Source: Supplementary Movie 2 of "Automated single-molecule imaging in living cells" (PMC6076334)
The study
The authors built an automated total internal reflection fluorescence (TIRF) microscope that finds cells, focuses, records and tracks single molecules in multi-well plates, and tested it on the epidermal growth factor receptor (EGFR) in living CHO-K1 cells.

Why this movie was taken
It compares cells given EGF (60 nM) with cells given a mock solution. The cells express EGFR-GFP; each bright spot is EGFR-GFP at the basal plasma membrane, in grey scale. The movie is edited in parts: first a 10 by 6 mosaic of 60 wells of one plate (about 2 s); then two wells side by side, mock on the left (EGF-) and EGF on the right (EGF+), for about 2 s; then automatic single-molecule tracking in those two wells, and surface reflection interference contrast (SRIC) images, which show the cell regions on the glass without fluorescence. Images were acquired at 33 ms per frame; no clock is printed, and the time since solution addition is not stated. Scale bar 10 µm.

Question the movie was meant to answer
Does the behaviour of the EGFR-GFP spots differ between cells given EGF and cells given mock solution, and if so, how?

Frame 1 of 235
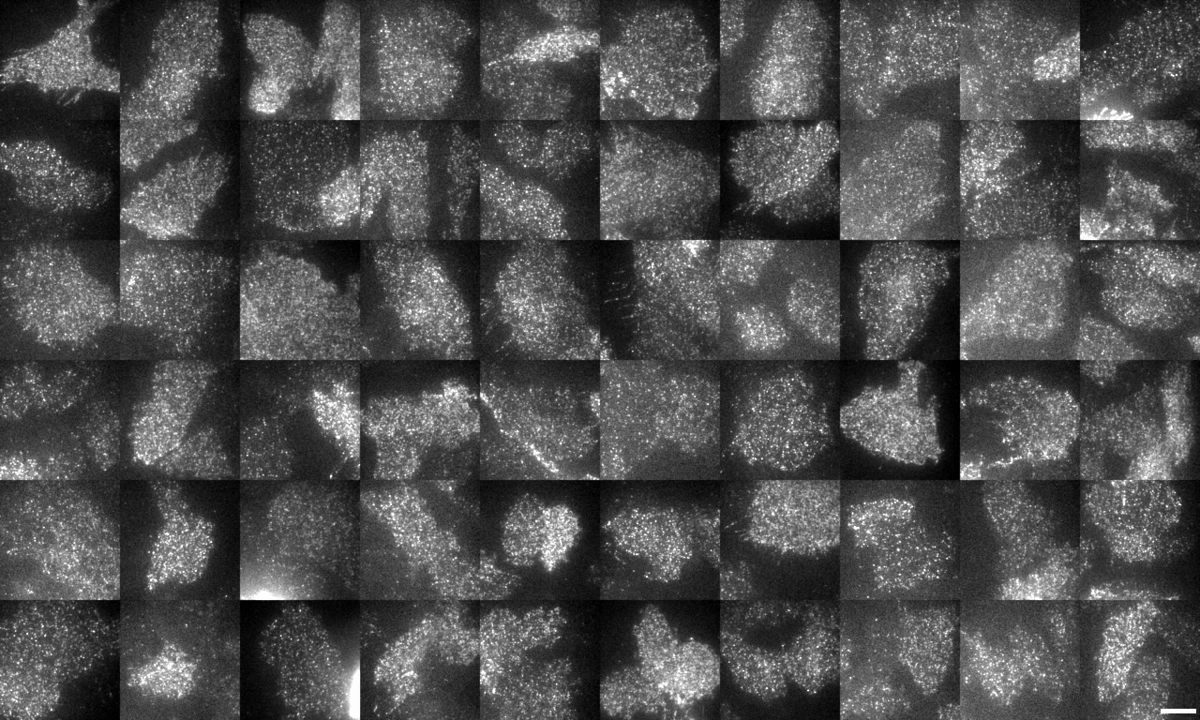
Each CHO-K1 cell carries EGFR-GFP, a receptor tyrosine kinase, in the membrane pressed against the glass, where TIRF lights only the lowest 100-200 nm or so. CHO cells are known to make little or no EGFR of their own, so the tagged receptor should account for nearly all EGF binding. From other work, unliganded receptors diffuse laterally as monomers and some preformed dimers. EGF stabilises an active dimer whose kinases phosphorylate each other's tails, adaptors such as Grb2 dock there, and receptors gather into slower, larger clusters, some of which enter clathrin-coated pits. EGF at 60 nM is well above the usual nanomolar affinity, so the experiment asks whether near-saturating ligand changes receptor mobility and clustering, read as spot movement and brightness.

At this moment receptors are spread over the whole basal membrane of cells in all 60 wells, as discrete puncta rather than a few large patches. Expression differs widely: some cells carry sparse, separable spots, while others are so crowded that spots merge into haze. Thin receptor-bearing processes at some margins are probably filopodia or retraction fibres, and bright seams may be cell edges or contacts. The wells are not marked by treatment, and one still frame cannot show mobility, so no EGF effect can be assigned yet.

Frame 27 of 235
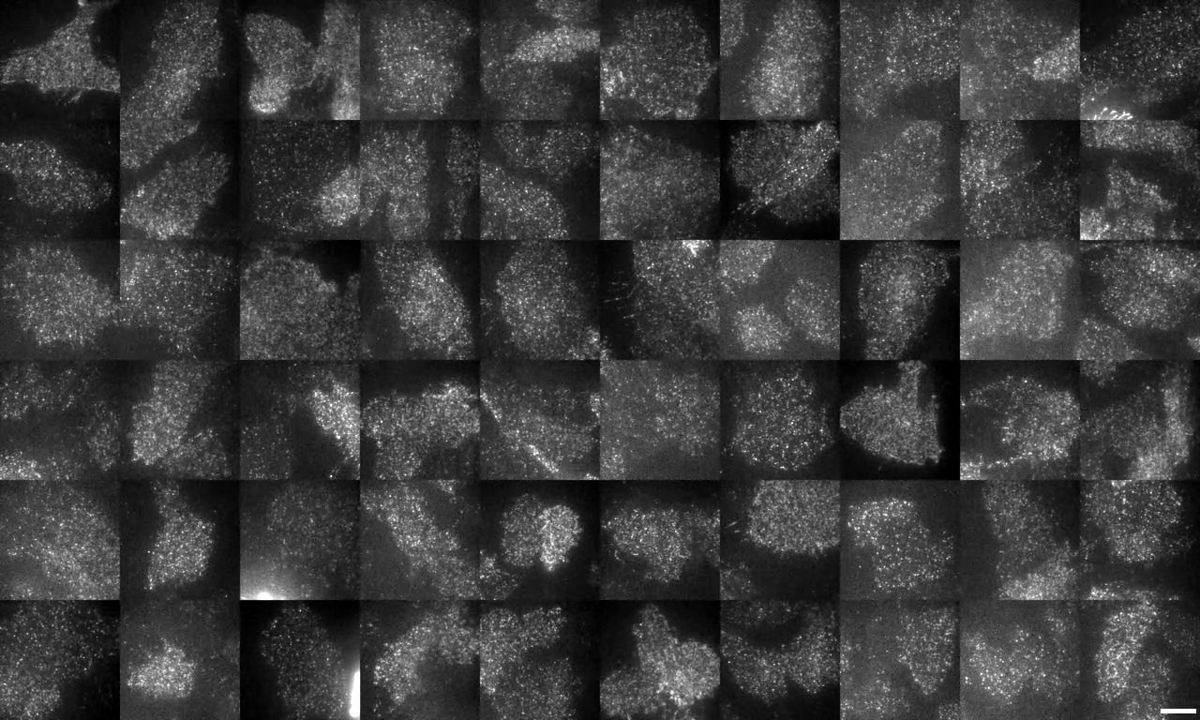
The receptors behave in two different ways across the plate. In about half the wells many EGFR-GFP puncta hold their places through this interval, about 0.9 s at 33 ms per frame, and fade where they are; in the other half the pattern of puncta dissolves and re-forms within a few tenths of a second. The two kinds alternate from well to well like a chequerboard, with only about one exception among 60, so the difference probably follows the treatment rather than chance variation between cells. In CHO cells, EGFR is known to diffuse at about 0.1 µm²/s and to slow after EGF (PMC6650801). A free receptor should therefore wander about 0.6 µm here, as the shifting wells suggest, and the wells with steady puncta are probably the EGF-treated ones, although none is labelled yet.

Cell outlines and marginal processes hold still while the GFP signal falls by roughly a quarter in nearly all wells, similarly in both kinds. EGF-driven uptake usually takes minutes and should spare mock wells, so photobleaching is the likelier cause. Bleached receptors remain in the membrane unseen, and a dimer with one bleached GFP can pass for a monomer. No large clusters visibly assemble.

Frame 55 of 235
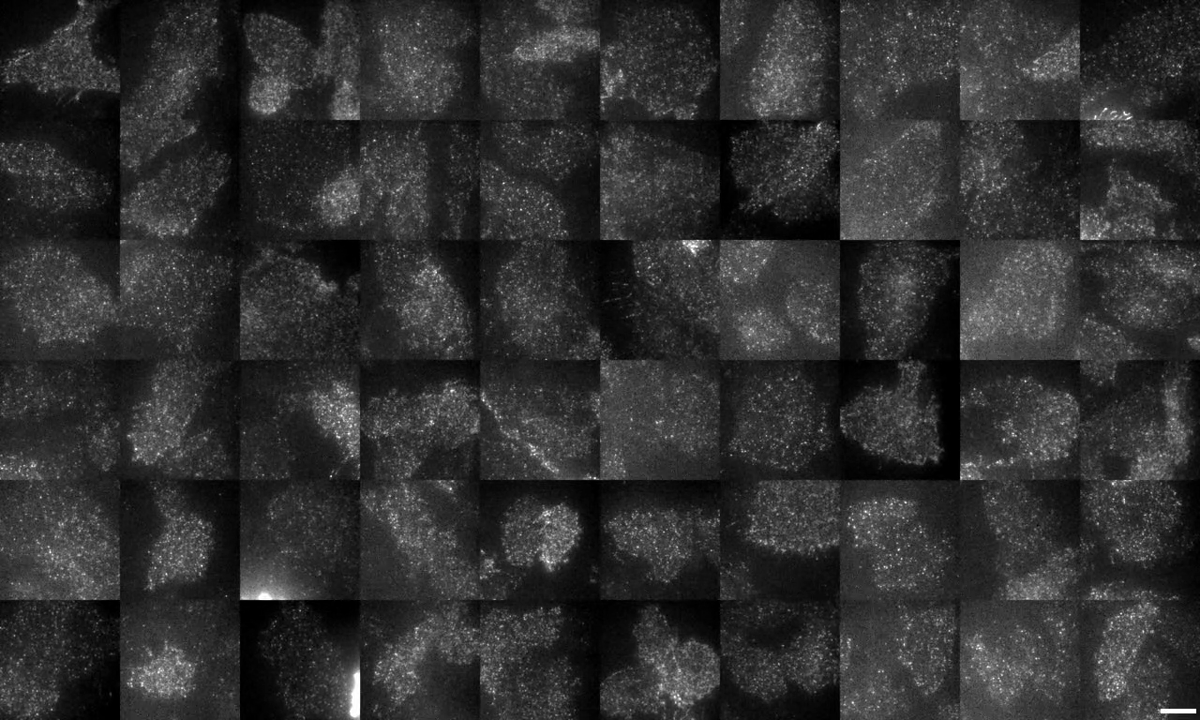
Receptors keep their two behaviours: in every other well the puncta mostly stay put and fade in place, while in the wells between them the pattern keeps reshuffling over another 0.9 s or so. A contrast that repeats with the plate layout fits receptors held in the EGF-treated wells and diffusing in the mock-treated ones, though the treatments are still unmarked. Visible EGFR-GFP falls by about another fifth, gradually and in both kinds of well, so GFP bleaching remains likelier than EGF-driven uptake. Cell margins, the thin processes and the bright seam in one well stay in place, so the cells are not visibly spreading or retracting.

One cell carries a band of especially bright puncta along one margin, which dims and thins without spreading inward. These may be receptor clusters, perhaps at clathrin-coated structures, losing their several GFPs one by one; local crowding of receptors is an alternative. No new large clusters visibly form, so what separates the two kinds of well is how long receptors stay in place, not the appearance of large patches.

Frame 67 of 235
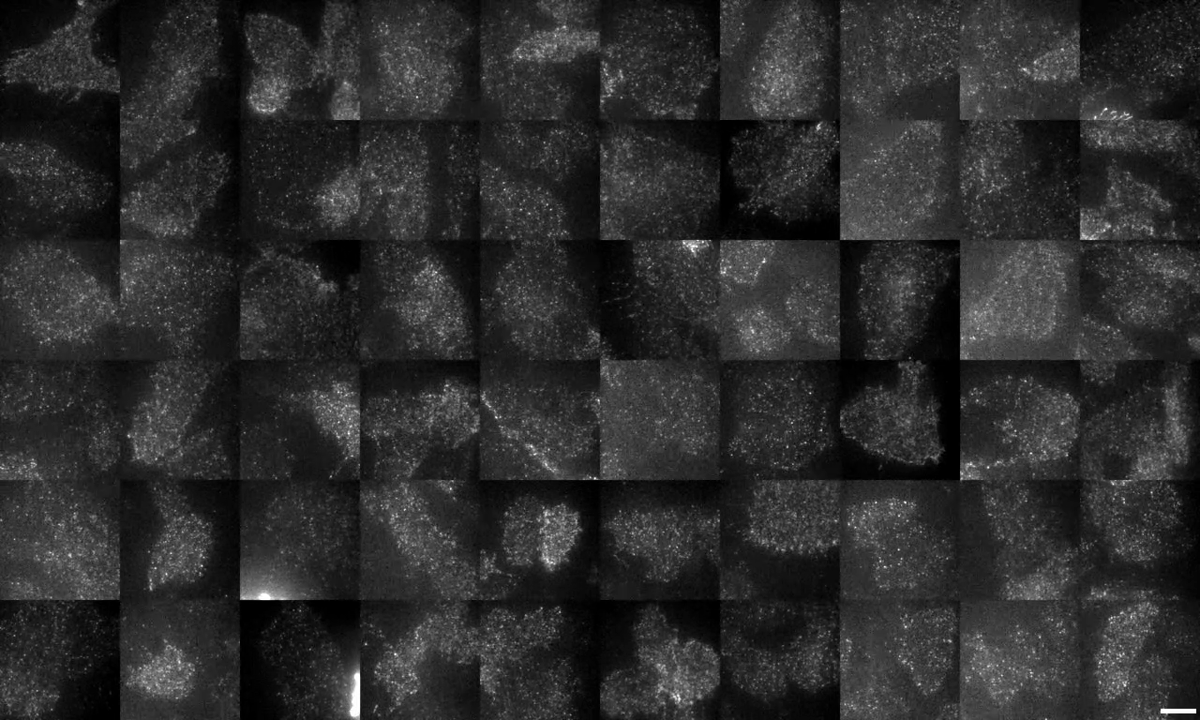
The receptor populations carry on as before over these roughly 0.4 s. Puncta persist in alternate wells and turn over in the wells between them; the gap is narrower than over longer intervals because diffusion has had less time to act. A freely diffusing receptor should wander only about 0.4 µm, and the turnover of dim spots also includes GFP blinking and bleaching. Outlines and marginal processes hold, so the cells keep their adhesion to the glass, and the signal drops only a little further.

The row of puncta along the seam between what look like neighbouring cells stays in place too. Membrane folds or overlapping edges, or receptors held in clusters or pits, could each keep signal there. This well belongs to the group with steady puncta, so the seam may combine geometry with the general arrest of receptors in that group. Over the whole mosaic, the alternation of steady and shifting wells is the main evidence that the treatment changes receptor mobility, with the steady wells probably the ones given EGF.

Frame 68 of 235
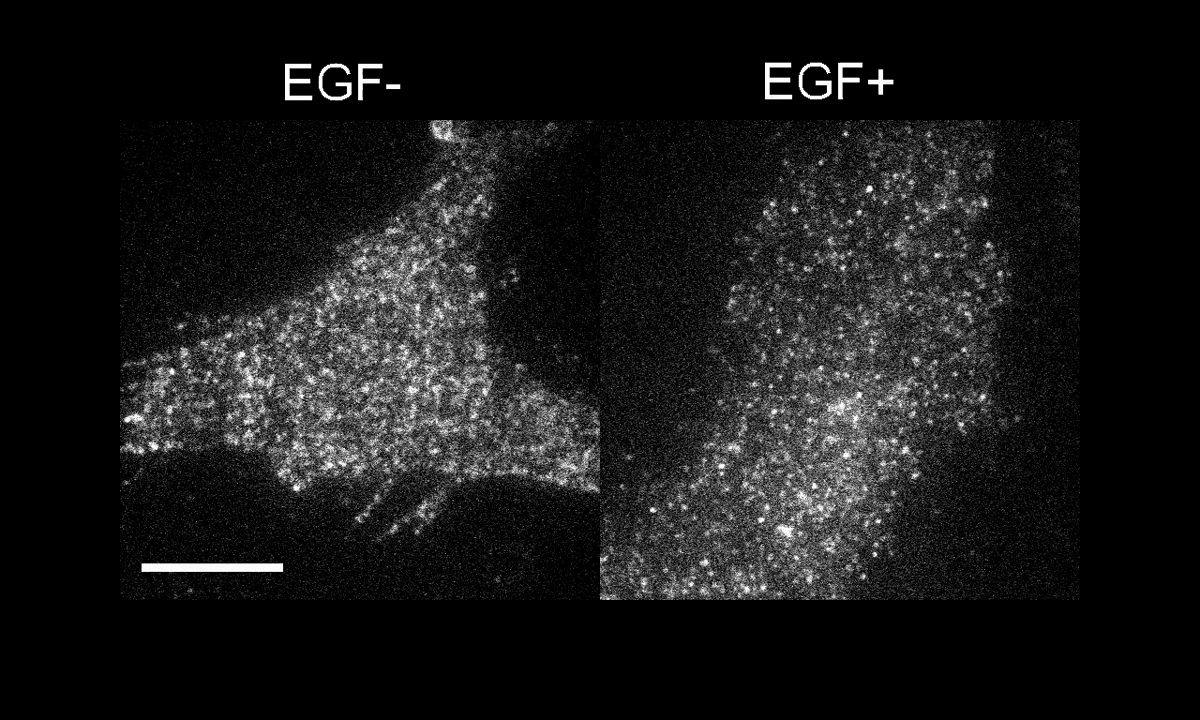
The movie now cuts to two labelled wells, so the change from the last frame is an edit, not a cell response. These are the first two cells of the mosaic's top row, replayed from about 0.3 s into the same recording. The labels give the two receptor behaviours a treatment: the mock-treated cell belongs to the wells whose puncta kept shifting, and the EGF-treated cell to those whose puncta stayed put.

In the mock-treated cell, EGFR-GFP packs the basal membrane so densely that many spots merge into a mottled mesh, and receptors also line the thin marginal processes, probably retraction fibres or filopodia. In the EGF-treated cell, many spots are compact, bright and separate against a dimmer background, with a denser, hazier central zone. Ligand-driven dimerisation and clustering would gather receptors into fewer, brighter spots like these, and some could sit in clathrin-coated pits. Receptors that barely move during a 33 ms exposure would also look sharper than diffusing ones. Lower expression, different bleaching or display scaling could contribute, so a still frame alone cannot separate clustering from slowing.

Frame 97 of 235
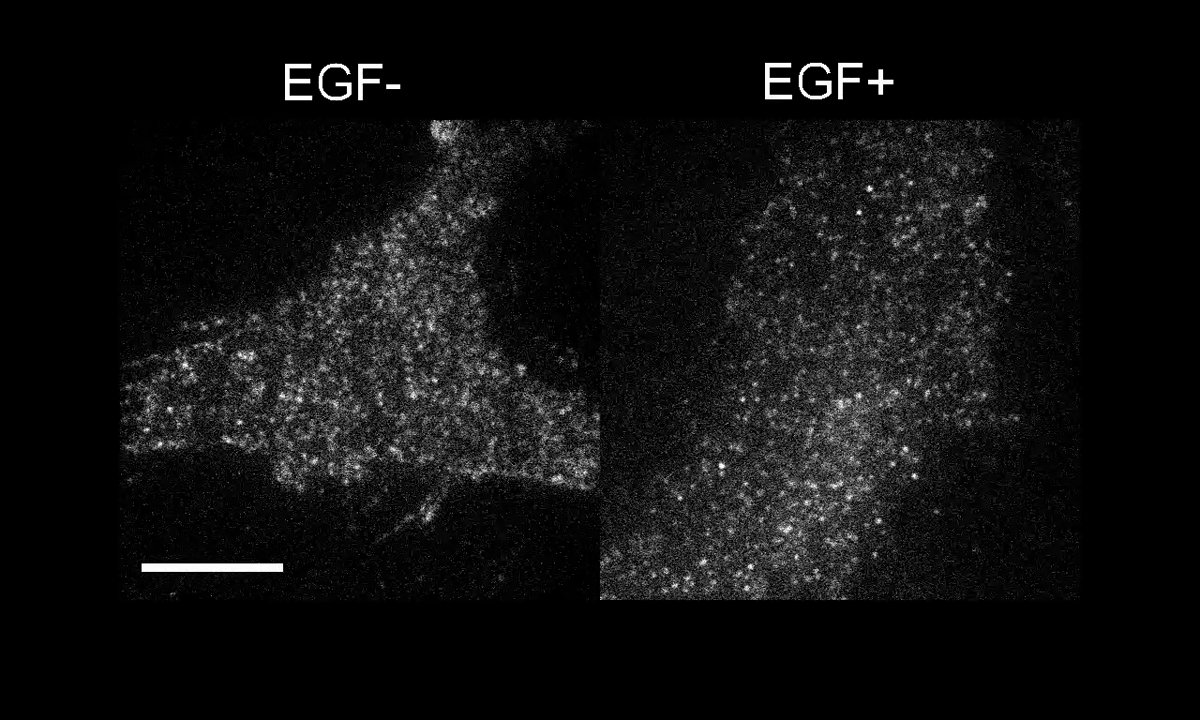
In the EGF-treated cell, most of the prominent receptors are held in place. Of the 80 brightest EGFR-GFP puncta, about 60% still have a spot within 0.2 µm of their position after about 1 s, when a freely diffusing receptor should have wandered some 0.6 µm; chance overlap would give about 5%. Many of the others probably vanish because their GFP bleaches or blinks. The held spots are scattered over the whole basal membrane, so this is a property of the population and not of a few special sites. Ligand-bound receptors gathered into clusters or clathrin-coated pits, or trapped by the membrane cytoskeleton, would behave this way.

In the mock-treated cell only about 17% of the brightest spots are matched, and the interior mesh reshuffles almost completely, as mobile receptors would. The spots that do persist lie largely along its edges and processes. Crowding and blinking add to the turnover but cannot by themselves explain so large a contrast.

Both cells lose signal while their main outlines hold, as bleaching predicts. One marginal process of the mock-treated cell fades almost from view, probably as its few receptors bleach or blink.

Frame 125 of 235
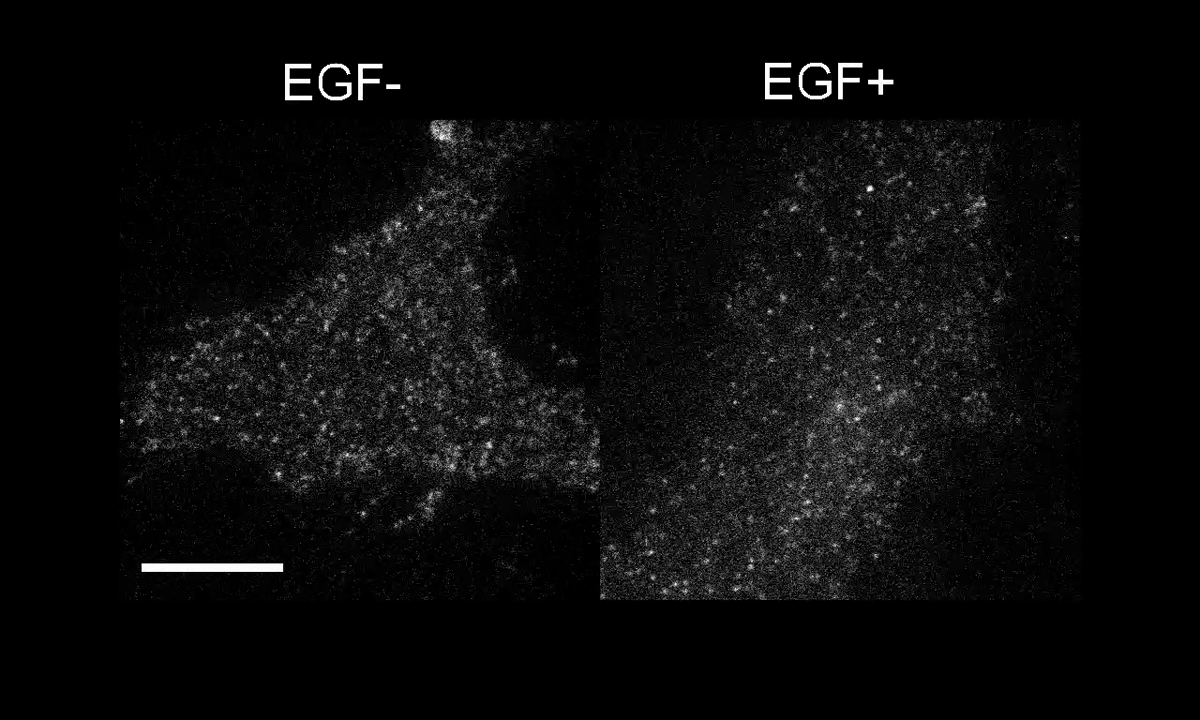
The receptors of the EGF-treated cell remain largely immobile as they bleach. The bright EGFR-GFP punctum in the upper part keeps its place to within about 0.1 µm, and so for nearly 2 s in all, when free diffusion would carry it about 0.9 µm. Its close neighbour dims by roughly a third but does not move, as an assembly losing some of its GFPs would. About half of the brightest spots again keep their positions over this interval, against about 15% in the mock-treated cell. Some spots beside the hazy zone disappear, probably through bleaching or blinking, so the immobile group shrinks because its label is lost and not visibly because receptors escape.

In the mock-treated cell, the mesh keeps reshuffling and dims further. Receptors form a beaded row along one margin for most of the interval, about 0.8 s, perhaps held on a membrane ridge or a thin process, so local confinement does not require EGF. The processes below still carry intermittent puncta, which fits receptors blinking and bleaching on structures that stay attached. The contrast between the two cells is therefore one of proportion: most prominent receptors are arrested with EGF, but only those at edges and processes without it.

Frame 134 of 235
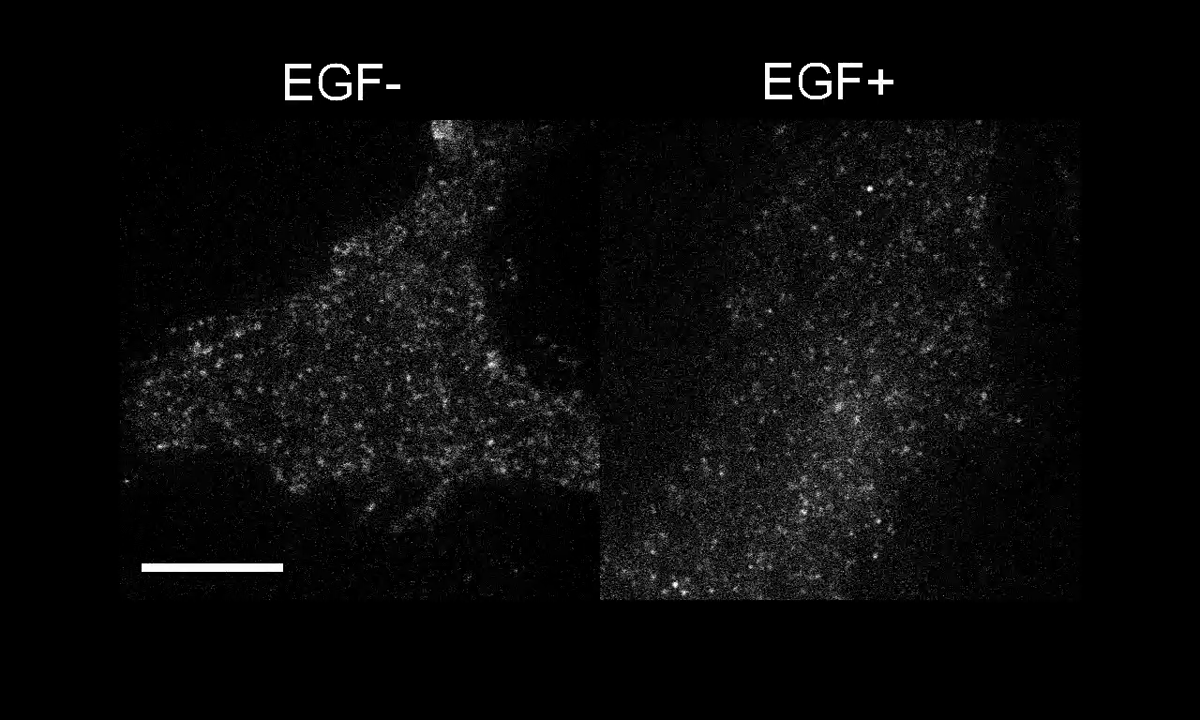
By the end of this section the receptors of the two cells can be compared as populations. Spots followed over its roughly 2.2 s spread in the mock-treated cell at about 0.12 µm²/s, reaching a root-mean-square 0.4 µm in 0.4 s, close to the 0.11 µm²/s reported for unstimulated EGFR in CHO cells (PMC6650801). In the EGF-treated cell the spread levels off near 0.2 µm, part of which is localisation error, so most tracked receptors are confined or immobile. Crowding makes links in the mock-treated cell less certain, but the broadening of the whole spot pattern shows the same contrast. Slowing by EGF is therefore well supported in this pair.

The upper punctum of the EGF-treated cell has still not moved, now for about 2.2 s in all. A close pair of spots near the lower edge has also held for about 1 s, and a brighter patch in the hazy zone stays put.

In the mock-treated cell, small bright groups of EGFR-GFP come and go at points on both margins within a few tenths of a second. Receptors may be diffusing onto a ridge or fold, or overlapping by chance. Bright groupings alone are therefore not a signature of ligand; staying in place is. Bleaching is also thinning the interior mesh into more separable spots.

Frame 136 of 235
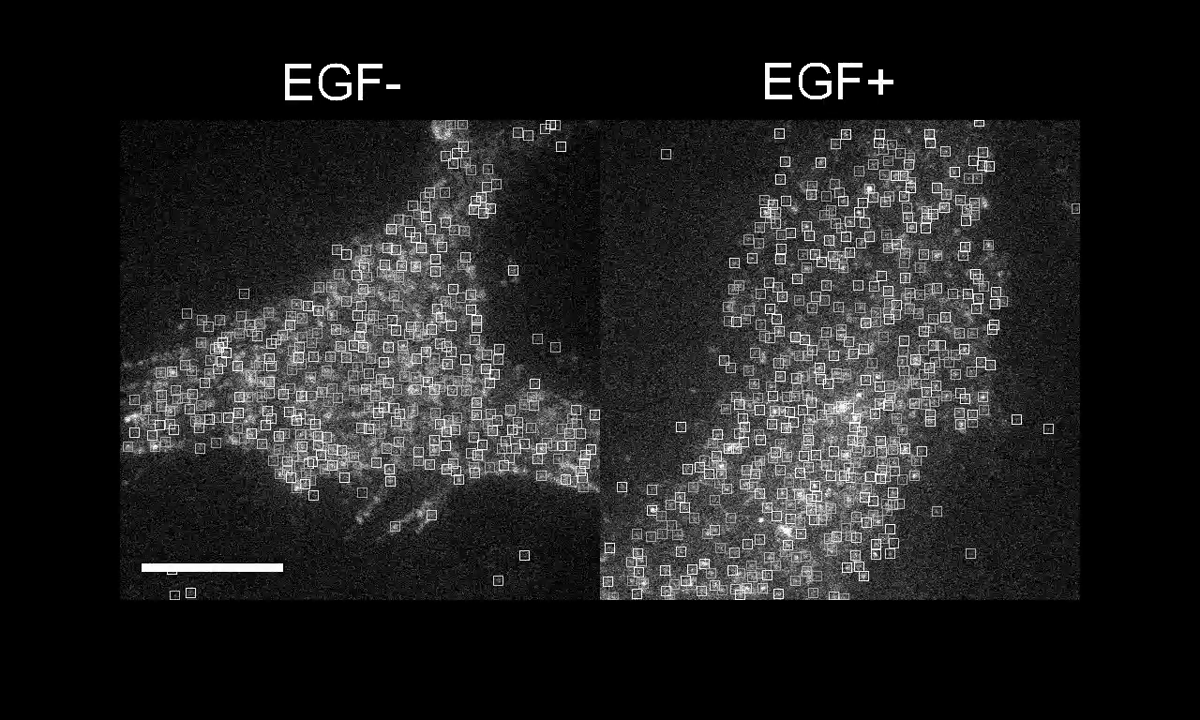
The receptors have not recovered or surged to the membrane. The movie cuts to the tracking section, which replays the two-well recording from its start in the same order, with the display brightened and some background lifted. Anything seen here is therefore the same receptors over the same 2.2 s and not independent evidence.

The boxes mark detected spots, several hundred in each cell and spread over nearly the whole basal membrane, so both conditions offer a broad sample of receptors. Boxes beyond the two bright cells may be false detections, stray fluorophores or sparse receptors in dim neighbours. Some very bright patches in the EGF-treated cell's hazy zone carry no box of their own, so the densest assemblies, possibly clusters or pits, may be under-sampled.

The long-lived upper punctum of the EGF-treated cell is bright again at its familiar place, and the mock-treated cell's marginal processes are visible again because these are the less-bleached early moments. Automatic detection of this kind matters because the difference between the cells lies in how the many receptors move, which a few bright spots cannot represent.

